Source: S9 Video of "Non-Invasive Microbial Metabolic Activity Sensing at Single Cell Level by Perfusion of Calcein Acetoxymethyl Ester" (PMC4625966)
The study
The authors grow wild-type Corynebacterium glutamicum ATCC 13032 as single-layer microcolonies in 1 µm high microfluidic chambers at 30 °C. They perfuse the medium with calcein acetoxymethyl ester (CAM) and follow growth and fluorescence of single cells during nutrient limitation or antibiotic exposure.

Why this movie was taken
It belongs to the intermittent iron supply experiment. Cells grew in CGXII minimal medium with 4% glucose (GLC), were switched to the same medium without iron at about 3.7 h, and returned to full medium at about 15 h. The label here is CGXII + 4 % GLC, and the printed clock runs from 18.5 to 22.4 hours. Single panel: phase contrast in grey with, apparently, calcein fluorescence overlaid in blue (colour key not stated). Intracellular esterases turn CAM into fluorescent calcein; the signal depends on this conversion and on any loss of calcein from the cell. The usual imaging interval was 8 min. A red arrow is added by the authors. Scale bar 2 µm.

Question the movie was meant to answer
After iron is supplied again, how do individual cells in the colony behave in growth, division and calcein signal, and do they differ from one another?

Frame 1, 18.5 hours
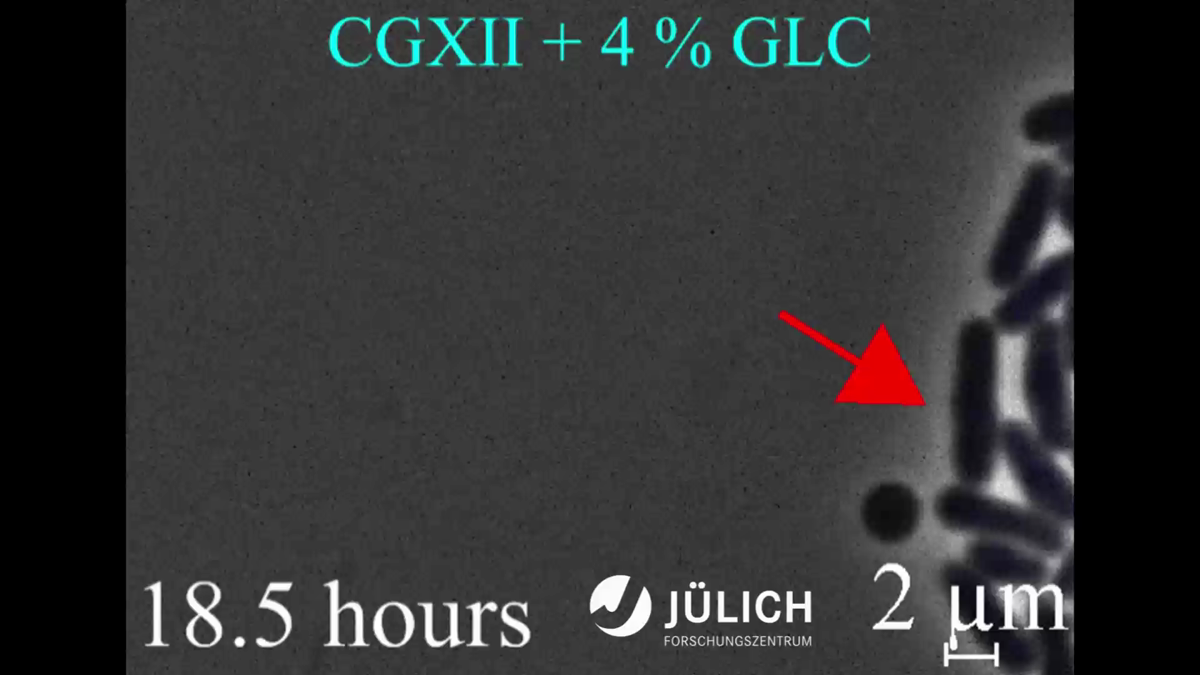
Corynebacterium glutamicum is a Gram-positive rod with a mycolic-acid outer layer. Other work shows that it elongates by inserting wall at its poles, and that its daughters snap apart at division into V-shaped pairs. Iron serves the respiratory cytochromes and Fe–S enzymes, so losing it should slow energy supply and biosynthesis. DNA precursor supply may be hit only indirectly, because the ribonucleotide reductase of a related Corynebacterium carries manganese in its active form (PMC8463856). CAM enters as an uncharged ester and esterases trap it as charged calcein, which live cells can also export. In this species growing cells keep a moderate signal because they export part of the calcein, and cells with reduced metabolism become brighter (PMC5007472). A dim cell may therefore be converting little CAM or exporting calcein well, so signal must be read alongside growth. The experiment asks whether about 11 h without iron leaves all siblings equally able to resume growth.

Iron has now been back for about 3.5 h. The edge of the colony holds intact, phase-dark rods in a single layer, with no obvious ghosts or lysis, though intact shape does not prove viability. Most rods carry a faint calcein tint; the arrowed cell at the outer rim has roughly half the tint of its neighbour. It is about 6 µm long with no clear constriction, so it has perhaps elongated without dividing. The nearby 2 µm disc lacks tint and is not a cell: in the whole-colony movie of the same colony it already sits there at 0 h, well away from the founder cells. One frame cannot show who is growing.

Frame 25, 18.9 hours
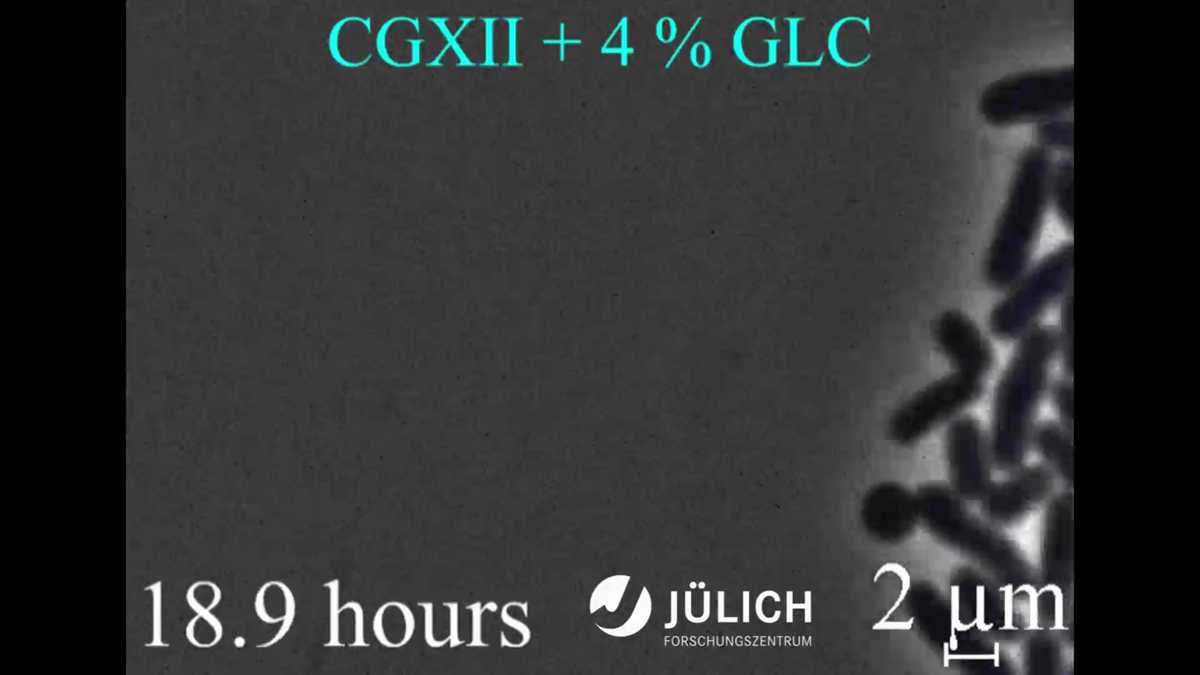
The arrowed cell can still divide, but it loses most of its remaining calcein as it does so. By 18.6 h the straight rod has become a sharply bent pair of daughters, one shorter than the other, still joined at their new poles. The jump within about one imaging interval fits the V-snap known in this genus, in which tension tears the outer wall around a finished septum; fast filming puts the snap itself at about 10 ms (PMC4999543). So the earlier idea of elongation without division was wrong: the septum was probably already built but invisible in phase contrast.

The tint, already weak, drops to almost nothing along most of the longer daughter as soon as the pair snaps, and fades more slowly in the shorter one, while the rod beside them keeps its tint. Calcein probably leaked as the envelope tore, though a burst of export would look the same. Emptying is not an inevitable cost of division: between 18.8 and 18.9 h a tinted neighbour apparently snaps too, and at least one of its daughters stays clearly tinted. Low calcein here does not mean a dead cell, since this one has just divided.

The rim pushes outward, consistent with renewed growth. A rod meets the disc, which neither moves nor changes size.

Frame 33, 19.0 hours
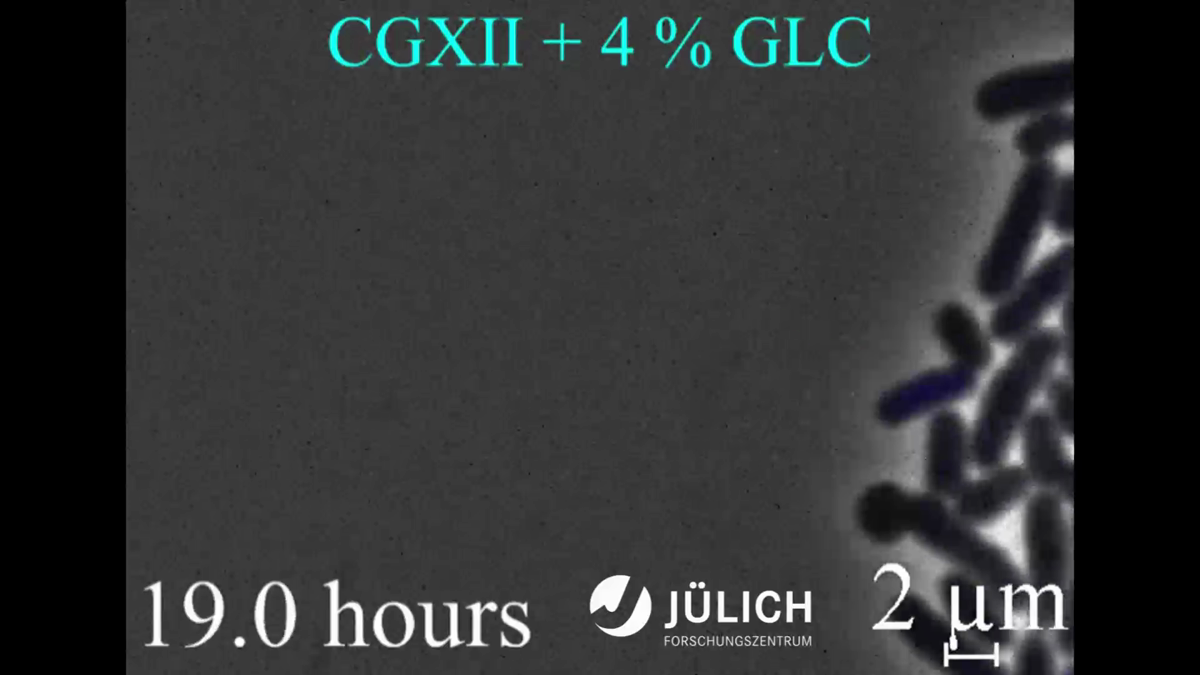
The two daughters of the arrowed cell now differ in how they handle calcein. Between 18.9 and 19.0 h, about one imaging interval, the longer daughter goes from darker than its neighbours to the strongest signal at the rim, while its shorter sister stays dark. The signal fills one daughter and stops at the junction, so their cytoplasms are probably sealed from each other, supporting a finished septum before the snap. The sisters share the same medium and frame, so CAM supply or exposure cannot easily explain the contrast.

New esterase synthesis seems unlikely to act so abruptly. More likely, calcein export falls or the envelope, perhaps torn at separation when this daughter lost its tint, admits more CAM; the movie cannot separate these. The bright daughter stays intact and retains dye, which argues against gross lysis, but it has not clearly lengthened, so brightness does not yet mean recovery.

The disc does not move as the neighbouring rod presses against it.

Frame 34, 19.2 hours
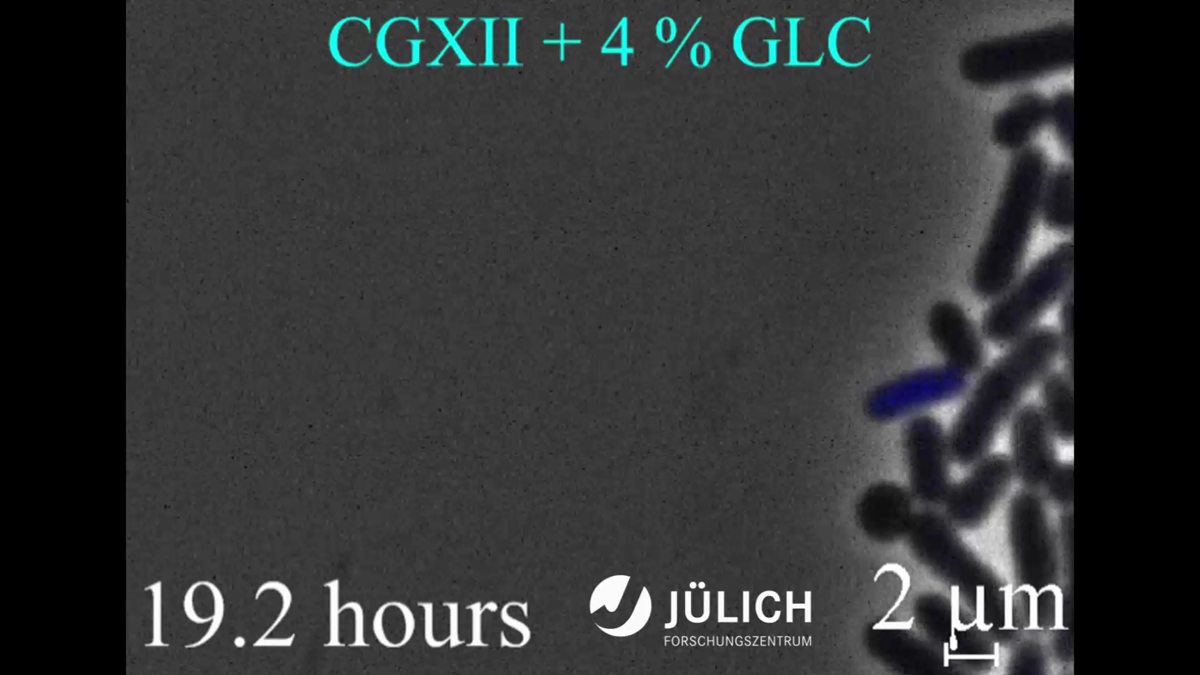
The longer daughter is still accumulating calcein, so the jump at 19.0 h was the start of a sustained imbalance rather than a brief pulse at separation. Its signal is now clearly stronger along the whole cell, while its sister, still touching at the new pole, stays dark. Esterases in the bright cell must be making calcein faster than it is lost, and its envelope still holds the charged product. Reduced export or easier CAM entry both remain possible; if strain at the snap opened the envelope to CAM, that change has not visibly reversed.

Neither sister measurably lengthens over these roughly 10 minutes, which is too short to call growth arrest. The surrounding rods, still only faintly tinted, are pushed outward, probably by growth deeper in the colony, and carry the pair along.

The disc stays put while nearby rods shift past it, as a fixed object would.

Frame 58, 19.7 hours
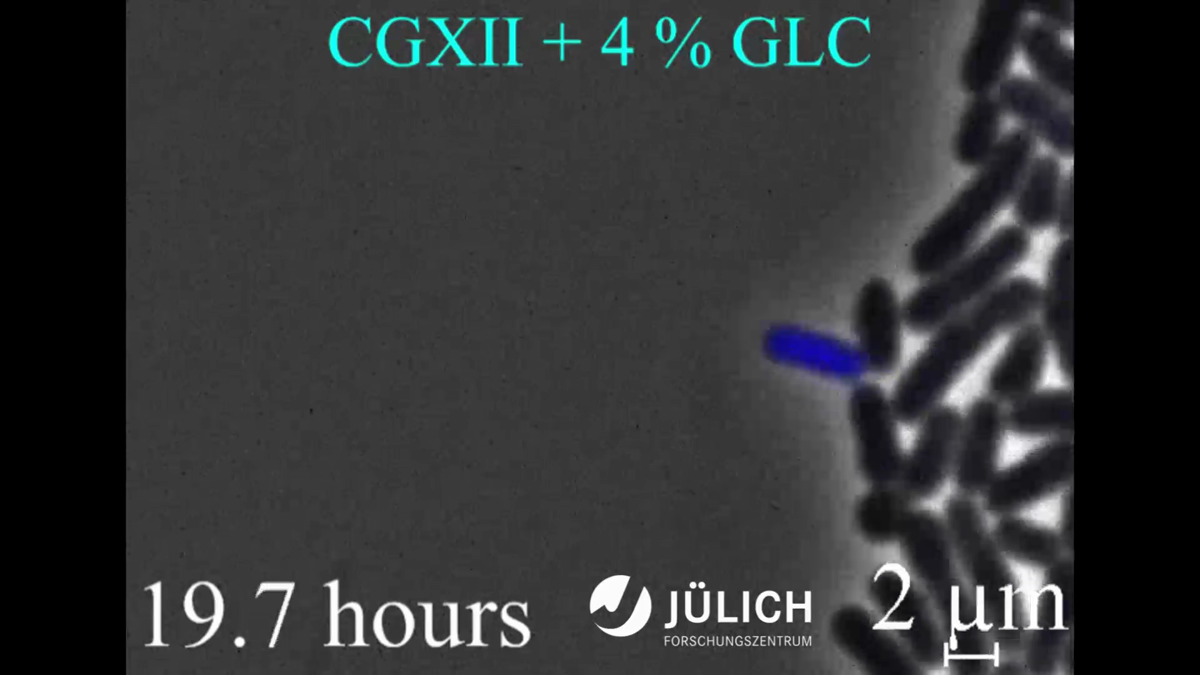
The two sisters now differ in growth as well as calcein handling. The dark daughter lengthens by roughly a quarter, from about 2.8 to 3.5 µm, and the tinted rod beside the pair also elongates. The bright daughter stays near 4 µm while its calcein signal keeps climbing. My earlier caution about growth arrest can now be partly lifted: half an hour in shared medium lets its relatives grow but not this cell.

Dilution by growth removes only about a fifth of the calcein in the dark sister, far too little to explain the contrast. Probably the arrested cell is short of the energy that export needs, so calcein made by its still-working esterases piles up; a more CAM-permeable envelope remains possible. Its retained dye and intact outline show that arrest here is not lysis.

The V between the sisters closes mostly after 19.6 h, as the neighbouring rod reaches their junction and probably levers the bright cell round. The disc keeps its place as rods crowd it.

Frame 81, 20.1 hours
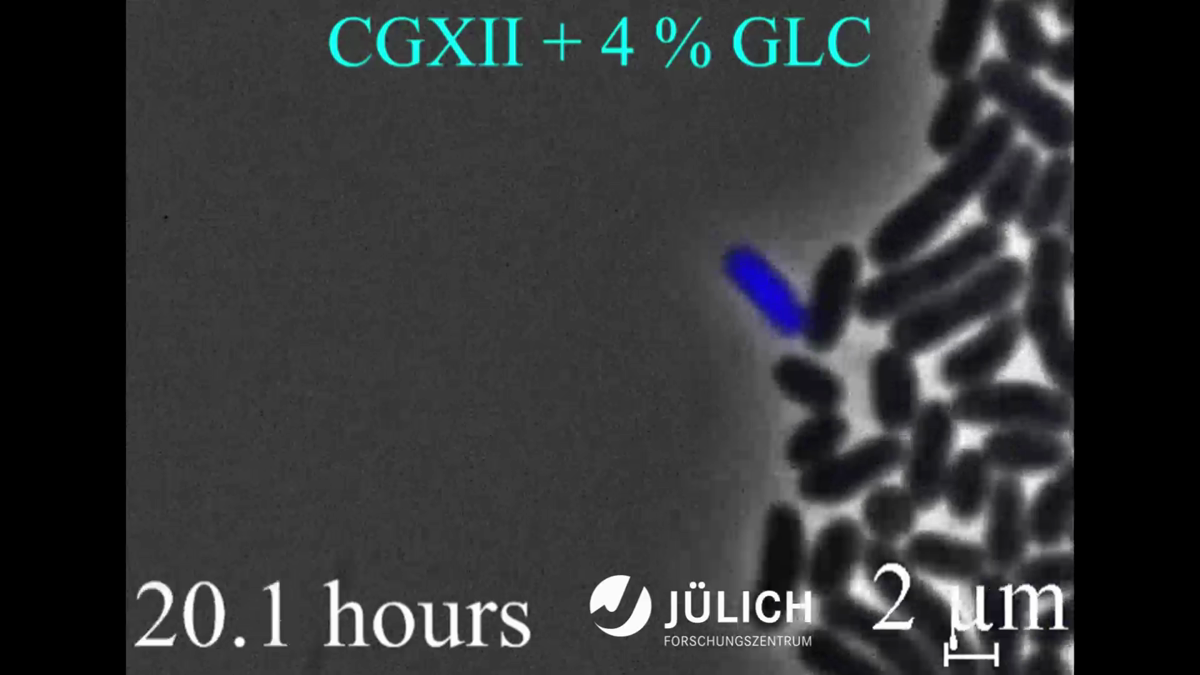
Recovery is now visible as completed divisions around the bright cell, while that cell stays arrested. A long neighbouring rod breaks into two angled daughters between 19.8 and 20.0 h, and the rod just below the bright cell follows by 20.1 h. Each break takes about one imaging interval, as expected for V-snaps. About five hours after iron returned, these cells evidently have enough energy and wall synthesis to finish septa, and probably enough nucleotide supply to have replicated their DNA.

The dark sister also keeps elongating, from about 3.5 to 4 µm. The bright sister shows no clear elongation and does not divide, yet its calcein signal still climbs until 20.0 h and then begins to level off, so its esterases work and its envelope holds dye. That fits failed export better than failed hydrolysis, though extra CAM entry is still possible.

The pair swings round as the long rod snaps beside it, so the motion is probably passive. Rods slide past the disc, which stays put.

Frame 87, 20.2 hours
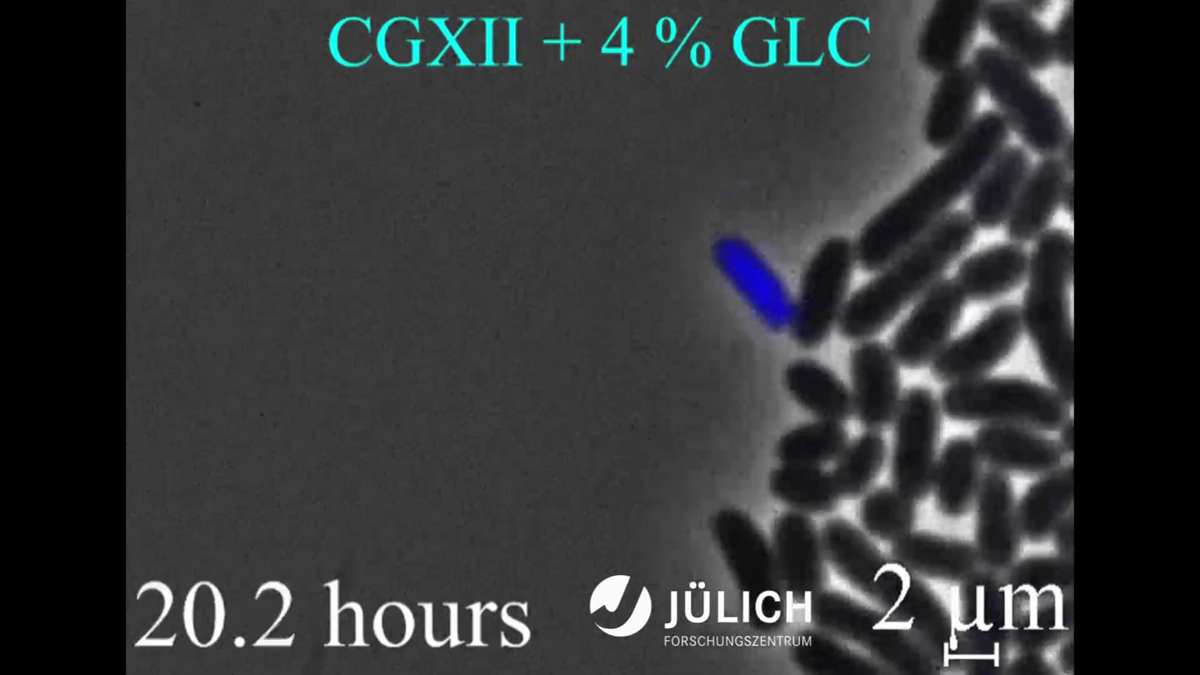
Growing cells complete two more divisions within about one imaging interval, while the calcein-rich cell still does not divide. One rod inward of the sister pair and another just beside the disc each become two angled daughters. Both breaks are complete in the next acquired image, so the snaps are faster than the sampling can resolve. The daughters in each pair are of similar length and only weakly fluorescent, which strengthens the link between active division and low calcein. These cells probably have the energy to export calcein, although lower CAM entry would look the same.

The bright cell stays near 4.3 µm and keeps its dye, but its signal has stopped rising without reaching the top of the display range, so production and loss are now roughly in balance. Its sister shows no measurable lengthening either, but one interval is too short to call this a pause. The pair shifts outward by about 0.4 µm, probably pushed by growth and division behind it.

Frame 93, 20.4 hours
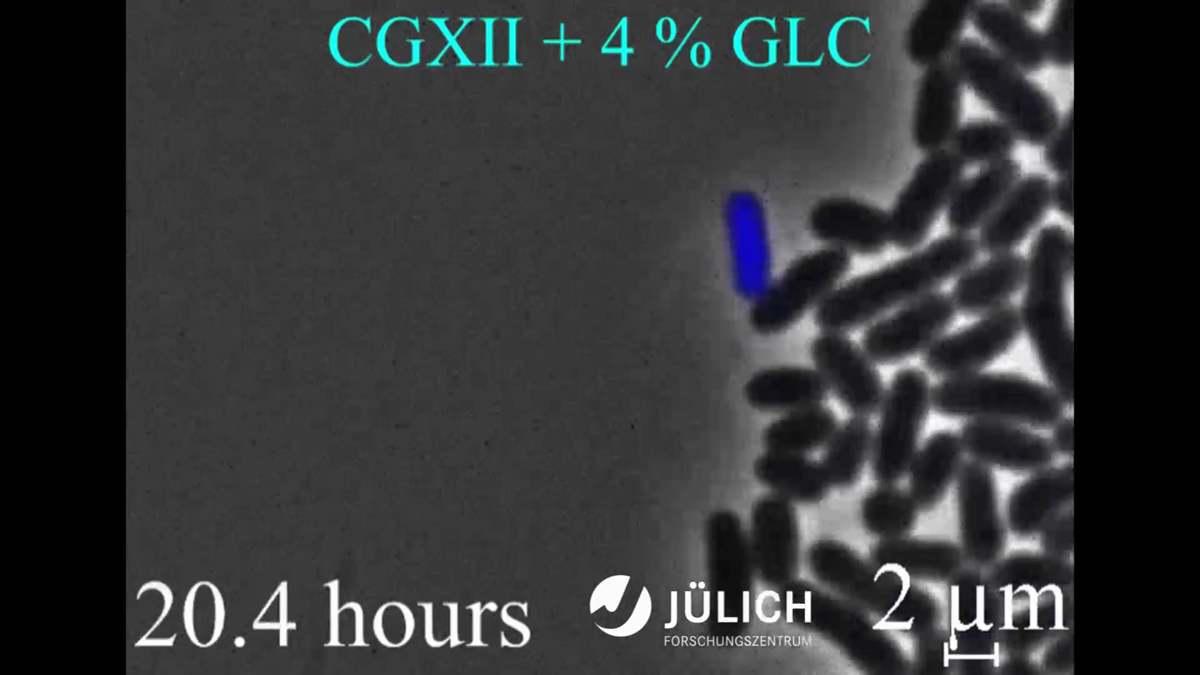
The colony's division wave reaches the long rod beside the sister pair. This rod, about 7 µm long at 20.2 h, is two angled daughters of roughly 3 to 4 µm in the next acquired image, both only faintly tinted. A similarly long rod just inward stays whole, so the growing cells are not dividing in step.

The snapping neighbour probably sweeps the pair round: the bright cell and its dark sister turn by about 30° and move outward by 1 to 2 µm, while the angle between them barely changes. Their new poles therefore still seem to be linked, probably by unsplit outer wall, almost two hours after the V-snap.

The bright cell stays near 4.2 µm. Its calcein signal slips by only about 5%, so being knocked round caused no gross leak, but production no longer outruns loss. The dark sister may have lengthened slightly, to about 4.3 µm, making the suspected pause less likely.

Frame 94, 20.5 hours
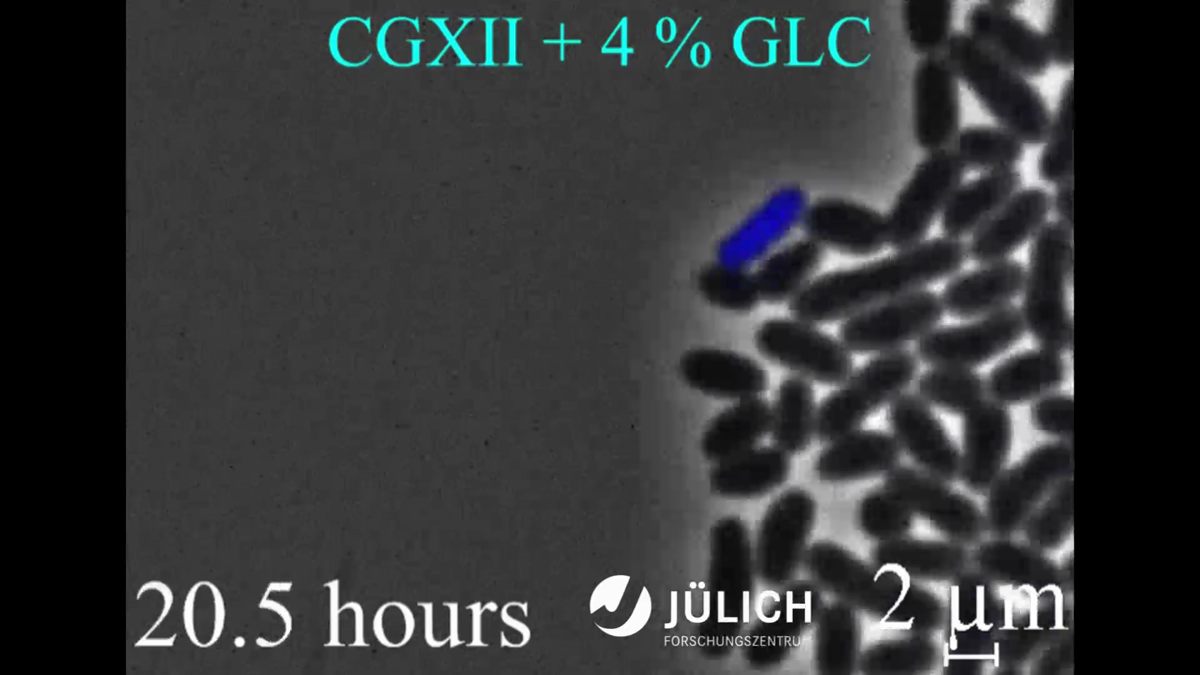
The dark sister has now completed a full cell cycle while its calcein-rich twin remains arrested. Within about one imaging interval, this roughly 4.5 µm cell becomes two angled daughters of about 2 to 3 µm, which fits a V-snap about 1.9 h after its own birth at 18.6 h. Both daughters stay dark. One division in a shared medium has therefore produced one sister able to restart growth and septation and one that has not, so recovery differs between individual cells. The cause could be damage or depletion carried over from starvation, or an injury at the snap, when calcein was lost.

The bright cell swings by roughly 55° as the outer daughter turns in the same direction, and their poles still touch. This supports the residual wall link suggested at 20.4 h. The bright cell's length does not change, but its calcein is now 15–20% below the peak of 20.1 h. With no growth to dilute it, loss by leak, export or bleaching must be outpacing production.

Deeper in, another rod of about 4.5 µm appears to snap. Growth and snapping push rim cells outward by up to about 2.5 µm, while the long inner rod still has not divided.

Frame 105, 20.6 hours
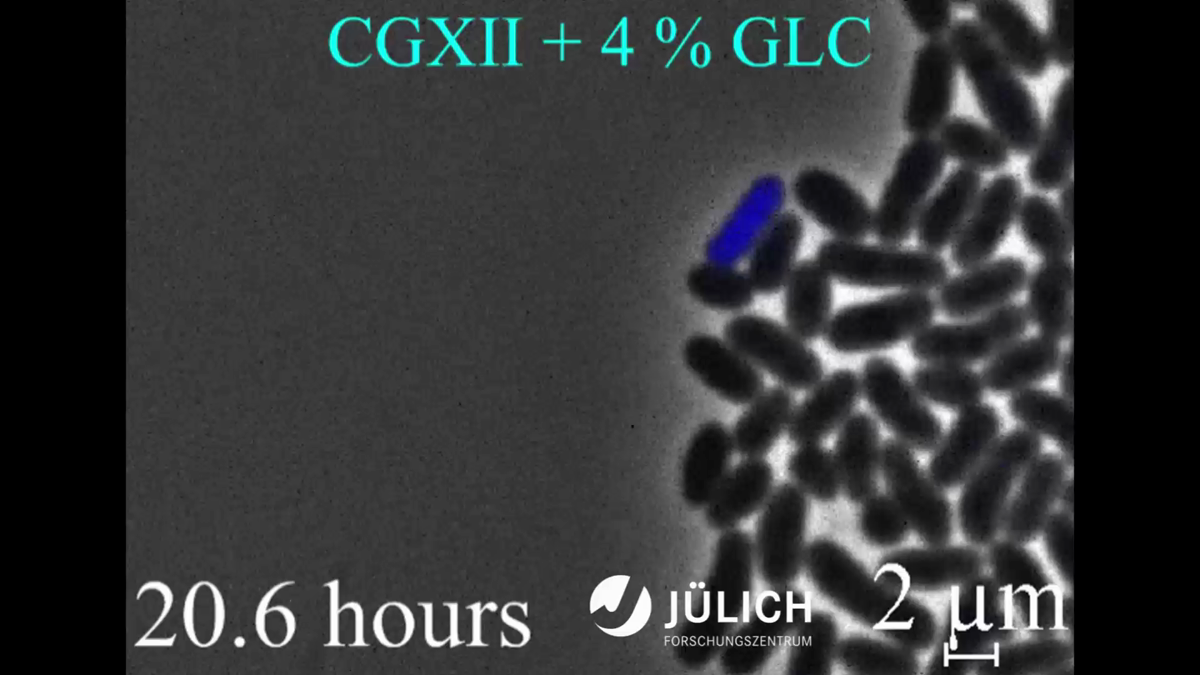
The long inner rod, the slow divider noted earlier, finally divides, so the delay was not arrest. Within about one imaging interval the nearly 7 µm cell becomes two daughters at roughly a right angle, an outer one of about 2.6 µm and an inner one of about 5 µm. This uneven split shows that its septum formed well off the middle. In other work *C. glutamicum*, which lacks the Min system, does not always place its septum at midcell (PMC3566199). A late septum, perhaps held back by slow chromosome replication after starvation, is another possible contributor. Both daughters stay dim, so low calcein again accompanies active division.

The short daughter swings in behind the two dark siblings and probably turns the inner one by about 25°. The bright cell turns only 10–15°, its pole still meeting the outer sibling as expected if the wall link persists. Two hours after birth it stays near 4.3 µm, undivided and intact, but its calcein continues to fall, to roughly a quarter below the peak of 20.1 h. The arrested cell is therefore not a perfectly sealed store of dye. Rods beside the disc rearrange, but it keeps its place.

